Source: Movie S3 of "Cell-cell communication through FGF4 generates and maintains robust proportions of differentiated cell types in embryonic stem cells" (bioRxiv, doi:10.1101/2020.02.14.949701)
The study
The authors give mouse embryonic stem cells a pulse of doxycycline to switch on GATA4-mCherry transiently, let them differentiate into epiblast-like or primitive endoderm-like cells, and test the role of FGF4 signalling.

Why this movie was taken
Cells carrying a short-lived Gata6 transcriptional reporter (Venus-NLS-PEST, VNP, nuclear) were flow sorted for VNP expression 16 h after a 6 h doxycycline pulse, as a proxy for primitive endoderm-like cells. They were reseeded in N2B27 medium with 10 ng/ml FGF4; companion movies show other conditions. All nuclei also carry constitutive H2B-Cerulean, used for tracking. The legend does not give the colours; magenta is probably VNP and cyan/blue H2B-Cerulean. Single panel, live widefield imaging, 40x oil objective, started within 2 h of sorting. One frame every 10 min; printed clock (hours:minutes) runs from 00:00 to 09:50. No scale bar.

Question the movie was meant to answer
How does Gata6 reporter level behave over time in individual sorted cells kept in FGF4?

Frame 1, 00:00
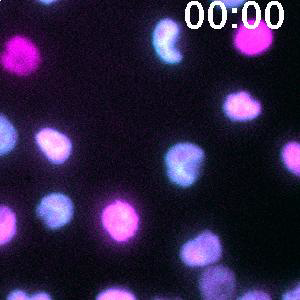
These are mouse embryonic stem cells at a fate decision that normally separates epiblast from primitive endoderm in the blastocyst. The 6 h doxycycline pulse made GATA4-mCherry, which can activate endogenous Gata6. From other work, GATA factors and NANOG repress each other, while FGF4, made mainly by epiblast-like cells, signals through FGF receptors and ERK to favour the endoderm side. Sorting removes the cells from their original neighbours, and added FGF4 replaces a signal they would otherwise receive from one another. The experiment asks whether Gata6 transcription holds under that supply. VNP carries a PEST degradation signal, so its level should follow recent promoter activity with a modest lag rather than accumulate.

Shortly after reseeding, the cells sit mostly apart, with few touching neighbours, so contact and local exchange are limited. Gata6 reporter activity is already uneven: several nuclei are dominated by VNP, others mix both signals, and some show mainly H2B-Cerulean, so the population starts from graded rather than uniform levels. VNP concentrates in the nuclei as its NLS predicts; the halo around the brightest is faint cytoplasmic protein or widefield blur. Several nuclei are indented or kidney-shaped, probably as cells reattach and spread. One frame cannot show whether any level is rising or falling.

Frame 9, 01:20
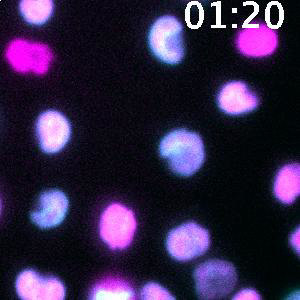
The sorted cells are holding their Gata6 reporter activity so far. VNP-rich nuclei stay rich, H2B-Cerulean-dominated ones stay low, and no tracked cell clearly switches class. Because PEST shortens VNP's life, lasting signal in the high cells suggests continued Gata6 transcription, probably helped by FGF4-ERK signalling, though 80 minutes is too short to exclude slow decay. Slightly brighter nuclei after 00:50 coincide with sharper focus, so I would not call that induction.

One VNP-positive cell at the lower edge enters mitosis. Its nucleus is intact at 00:50, VNP becomes diffuse by 01:10, and by 01:20 H2B-Cerulean forms a compact bright bar, probably a metaphase plate seen edge-on, with VNP around it. Nuclear envelope breakdown releases VNP into the cytoplasm, so the weaker nuclear signal there is redistribution, not promoter shutdown.

Elsewhere, nuclei drift and reshape. The central nucleus's notch shifts from one side to the other, suggesting rotation or changing cytoplasmic pressure rather than a fixed deformity.

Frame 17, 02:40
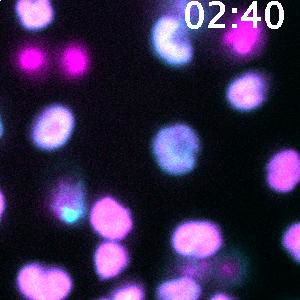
The Gata6 reporter state passes through cell division in these cells. The VNP-rich cell at the upper left loses its lobed nucleus by 01:50 as VNP spreads through a rounded cell, shows two blurred bodies by 02:10, and by 02:40 has become two compact, VNP-positive nuclei. This is consistent with daughters re-importing inherited protein, probably topped up by renewed transcription. The lower-edge metaphase cell also exits mitosis, leaving at least one small VNP-rich nucleus by 01:50.

Two cells with weaker VNP appear to die. In the lower-left one, the chromatin of the kidney-shaped nucleus condenses by 01:40, breaks into pieces by 01:50, and then alternates between an off-centre clump and scattered fragments without forming daughter nuclei. This fits apoptotic fragmentation better than normal mitosis, though death during a failed mitosis is possible. The dim cell at lower right condenses at 01:40 and fragments similarly, leaving two compact bodies by 02:20. Sorting stress is a likely cause, and two deaths cannot establish a link to low Gata6.

The mixed nucleus beside that dying cell becomes steadily richer in VNP, possibly reflecting rising Gata6 transcription, while the central nucleus stays low.

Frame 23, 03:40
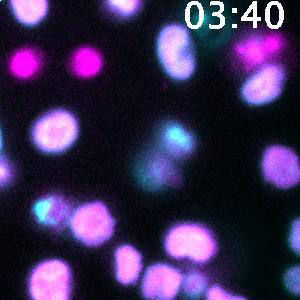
Gata6 reporter activity is now diverging among cells that share the same FGF4 supply. The nucleus at the right edge loses about a fifth of its VNP over the hour while H2B-Cerulean holds nearly steady, and the rounder VNP-rich nucleus beside the lower-left dying cell begins a slower decline. These are the first sustained losses I can follow. Because PEST limits VNP's lifetime, Gata6 transcription has probably weakened in both. The mixed nucleus near the lower-right dying cell holds its earlier gain, the notched upper-centre nucleus starts to gain by 03:40, and the two sister nuclei at upper left stay strongly positive as they enlarge and separate, so the high state outlasts division there.

Division is not confined to VNP-rich cells. In the VNP-low central cell, chromatin condenses and VNP disperses by 03:20, a metaphase-like plate forms by 03:30, and two bodies appear by 03:40. One is blurred, so this is probably anaphase or telophase with a daughter out of focus.

The lower-left cell blebs repeatedly while its chromatin loosens in appearance and re-forms an eccentric clump, strengthening the case for apoptosis. The VNP-rich cell at upper right becomes irregular and lobed; division and death both remain possible.

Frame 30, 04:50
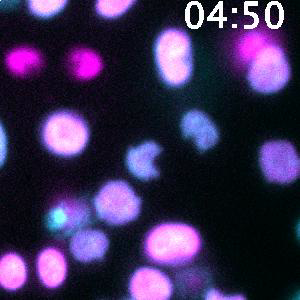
Gata6 reporter activity keeps diverging, now by loss as well as gain. The small, formerly VNP-rich nucleus that migrates past the lower-left dying cell shifts toward H2B-Cerulean between 04:00 and 04:50, and its rounder neighbour declines more gradually. The migrating nucleus can be followed back to the lower-edge division of 01:20–01:50, so a daughter born VNP-rich can lose the state about three hours later. Other nuclei stay bright or gain VNP, including the notched one at upper centre, so bleaching alone is unlikely. Reduced Gata6 transcription, exposed by PEST-driven turnover, is the simplest reading; added FGF4 apparently does not hold every cell high. Weaker receptor–ERK response or fading GATA4 could contribute, but neither is measured here.

Division itself preserves both states at first. The VNP-rich lower-left cell reaches metaphase by 03:50, separates its chromatin by 04:00 and has two VNP-rich nuclei by 04:20. The central cell's division is now confirmed: its two daughters re-form indented nuclei and remain low.

The upper-right lobed cell has rounded into one blurred VNP-rich body without visibly dividing. The apoptotic cell's chromatin blurs, then appears clumped again, partly a focus effect.

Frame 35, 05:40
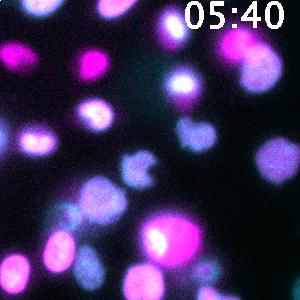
Three cells with strong Gata6 reporter signal enter mitosis in close succession, so high Gata6 activity is compatible with continued proliferation in FGF4. In the round left-hand cell, VNP floods the cytoplasm by 05:00, H2B-Cerulean lines up as a plate at 05:10, and two daughters separate by 05:20. By 05:40 VNP is back in both nuclei, implying rebuilt envelopes and NLS-driven import within about 20 minutes. This is too fast to need much new transcription, so inherited protein probably supplies most of it.

The notched upper-centre cell goes from intact nucleus to separated daughters between 05:10 and 05:30; at 05:40 some VNP still lies outside their compact chromatin. The lower-centre cell, which had been gaining VNP, has just broken down its envelope, with its chromatin off to one side, probably in prometaphase or metaphase.

Meanwhile the small migrating nucleus becomes H2B-Cerulean-dominated and its rounder neighbour keeps fading without dividing, so dilution by division cannot explain their loss; weaker Gata6 transcription still fits best.

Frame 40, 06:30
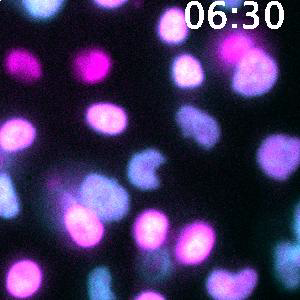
The strong Gata6 reporter state comes through all three divisions intact, and sister cells match. The lower-centre cell separates its chromatin by 05:50, pinches into two by 06:00, and has VNP concentrated in both daughter nuclei by 06:10. This fits rapid re-import of inherited VNP, as in the previous divisions. The upper-centre sisters have cleared most of their cytoplasmic VNP, and they and the left-hand pair stay bright as their nuclei re-expand. Continued brightness after import suggests that Gata6 transcription has resumed, though inherited protein probably still contributes.

A further undivided cell is now losing the state: the nucleus at the top-left edge, VNP-rich for hours, becomes H2B-Cerulean-dominated by 06:20 while its H2B-Cerulean stays steady, which fits falling Gata6 transcription rather than focus or dilution. The migrating nucleus fades further. Both central daughters remain weak nearly three hours after dividing. A VNP-rich nucleus moves against the large, faded one, yet their levels stay distinct. Over this interval, proximity does not even out their states, so cell-intrinsic differences, perhaps in the GATA6–NANOG balance or ERK response, probably matter alongside FGF4.

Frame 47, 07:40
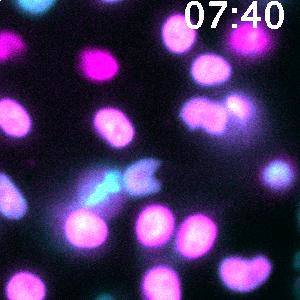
Several cells with low or intermediate Gata6 reporter activity are now gaining it, so the low state is not fixed. The notched central daughter gains VNP steadily until 07:30 and looks much richer at 07:40, though blur from its neighbour may exaggerate the last step; its C-shaped sister rises only slightly, so sisters can diverge hours after division. The left-edge and lower-right kidney-shaped nuclei also gain VNP, probably through renewed Gata6 transcription under FGF4. Loss continues beside these gains: the top-left edge nucleus drops by about another 40% over the hour.

The large faded cell condenses its chromatin by 07:30 and forms a metaphase-like plate by 07:40, so low reporter activity does not prevent division. The right-edge cell regains a little VNP by 07:00, then disperses it and condenses its chromatin by 07:10; by 07:40 one small nucleus is visible, and VNP around it suggests incomplete re-import. The large upper-right cell gains VNP, rounds, then abruptly spreads it around a compact body, probably in mitosis.

A ring-like, VNP-poor body below the lower-centre sisters, present since before they divided, tightens into a compact spot by 07:00 and fades from view by 07:30. It is probably a remnant of the cell that died nearby earlier.

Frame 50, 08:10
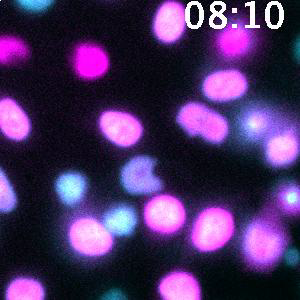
A low Gata6 reporter state now also passes through division. The large faded cell separates its chromatin by 07:50 and has two rounded, H2B-Cerulean-dominated nuclei by 08:10. Little VNP returns to them, although other cells re-import theirs within 10 to 20 minutes, so the mother probably had little to hand on and Gata6 transcription has not yet recovered.

The right-edge nucleus, by contrast, regains VNP by 07:50 as its cytoplasmic halo clears, which supports delayed import after mitosis rather than new expression. The notched central daughter stays VNP-rich once its blurred neighbour moves away, so its gain was real; its C-shaped sister still lags.

That neighbour has kept a compact body in a diffuse halo for 30 minutes without a clear plate or daughters, making death more plausible than I suggested. The lower-right kidney-shaped nucleus abruptly rounds and blurs at 08:10, perhaps entering mitosis, beside a newly visible cell with condensed chromatin.

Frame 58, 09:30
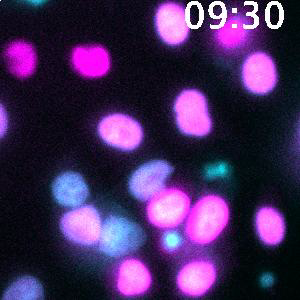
High Gata6 reporter activity again survives division, but it is lost hours later in an older sister pair. The lower-right kidney-shaped cell did enter mitosis: it disperses VNP by 08:20, shows two bodies by 08:30 and two VNP-rich nuclei by 08:50, one of which later drifts out of view. The VNP-rich cell at the bottom lines up its chromatin by 08:40 and has two strongly positive nuclei by 09:20.

The sisters born lower left around 04:00 now both decline. The bottom-left one loses more than half its VNP between 08:30 and 09:30, and the one wedged between the faded cell's daughters dims more slowly, with steady H2B-Cerulean in both. So fast a loss means VNP turns over within about an hour, and Gata6 transcription has probably dropped.

The low state persists too. The faded cell's daughters enlarge but remain H2B-Cerulean-dominated about 100 minutes after separating. The notched central sister becomes richer in VNP; the C-shaped one lags.

One cell with compact chromatin dies above the lower-centre sisters. Its VNP halo vanishes between 09:00 and 09:20, leaving faint, ragged H2B-Cerulean. Membrane rupture probably releases soluble VNP while DNA-bound histone stays behind, so this loss does not report Gata6 shutdown. The compact body newly visible beside those sisters is probably another dead cell.

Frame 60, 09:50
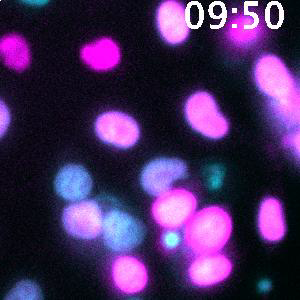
The cells end the movie with Gata6 reporter activity mostly high but still mixed. Most nuclei in view stay VNP-rich, including those from recent divisions, while the faded cell's two daughters remain H2B-Cerulean-dominated about two hours after separating. That is long enough for nuclear import to finish, so their low signal probably reflects weak Gata6 transcription rather than delayed recovery. The C-shaped nucleus also stays low against a VNP-rich neighbour. The nucleus wedged between the faded daughters continues its slow decline with steady H2B-Cerulean, and its bottom-left sister is now H2B-Cerulean-dominated, so both members of that pair are losing the state.

Blurred VNP-positive material, probably one or more cells above the focal plane, enters at the right edge by 09:40 and overlaps an elongating VNP-rich nucleus by 09:50. The dead cell's ragged chromatin fades further.

Added FGF4 is thus compatible with lasting Gata6 activity through division, but does not enforce it in every cell. The companion movies make its contribution clear: without added FGF4, VNP falls in most sorted cells within about four hours, with some VNP-rich cells appearing again later, and with the MEK inhibitor nearly every cell becomes and stays VNP-poor.

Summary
These embryonic stem cells carry a GATA-driven endoderm programme started by the doxycycline pulse. VNP reports recent Gata6 promoter activity because PEST shortens its life; in cells that switch down, it halves in about an hour. From other work, FGF4 favours this programme through ERK, and blastocysts lacking FGF4 end with only epiblast [PMC9308780]. At 00:00 the cells are mostly separate, with graded VNP. By 03:40 one mixed cell has gained VNP, while a right-edge and a lower-left cell are losing it. A small migrating daughter fades from about 04:00, and a top-left edge cell turns low by 06:20. Others recover: one low central daughter, born around 03:40, is VNP-rich by 08:00, and the right-edge lineage is VNP-rich again by 08:10. Cells with high or low reporter divide; VNP disperses when the nuclear envelope breaks down and usually returns to daughter nuclei within 10–30 minutes. The faded lower-left cell's daughters, separated by 07:50, stay low to 09:50. From about 08:30 a sister pair born near 04:00 also declines. Several cells die. By the end, most visible nuclei are VNP-rich, and some cells lie in close clusters of mixed state.

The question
Individual sorted cells kept in FGF4 mostly maintain or increase their Gata6 reporter level, and high activity commonly survives division. The 00:00, 05:40 and 09:50 frames show this best. Since VNP can halve in about an hour, a level held for ten hours needs continued expression. A minority lose activity: one lower-left cell is VNP-rich at 03:40, intermediate at 05:40, and has VNP-poor daughters at 08:10. Single cells can also reverse direction, so their level is neither locked nor uniform. The companion movies supply the contrast: without added FGF4 most cells lose VNP within about four hours, though some VNP-rich cells appear later, and under MEK inhibition nearly all stay low. Together they support maintenance by FGF4 acting through MEK–ERK, in most but not all cells. The brightest nuclei exceed the display range, which hides changes among high cells, and cells enter, leave and overlap; quantified raw tracks are needed.

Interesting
Sister cells can diverge or fall together. After the central cell divides around 03:40, both daughters are low at 05:40, but only one is VNP-rich at 08:10. By contrast, both VNP-rich sisters born lower left around 04:00 begin to decline more than four hours later, at different speeds. Divergence could reflect unequal GATA6, NANOG or ERK response, or chance in promoter firing; shared decline could reflect inherited state. I am confident of both patterns, not their causes. Tracking many sister pairs with an ERK reporter, then staining for both factors, would test this.

The upper-left sisters show strong VNP with almost no visible H2B-Cerulean through 09:50. Their histone transgene may be silenced or weakly expressed, so a VNP/Cerulean ratio could overstate Gata6 activity there. I am fairly sure of the imbalance; separate channel intensities and GATA6 staining would resolve it.

Two cells with weak VNP die early, including the lower-left cell whose chromatin condenses from 01:40, but a later dying cell still holds VNP until about 09:10. Low Gata6 might reduce survival in this medium, but sorting stress is equally plausible. Confidence in any link is low. Caspase imaging in VNP-high and VNP-low cells, with unsorted controls, would separate these explanations.

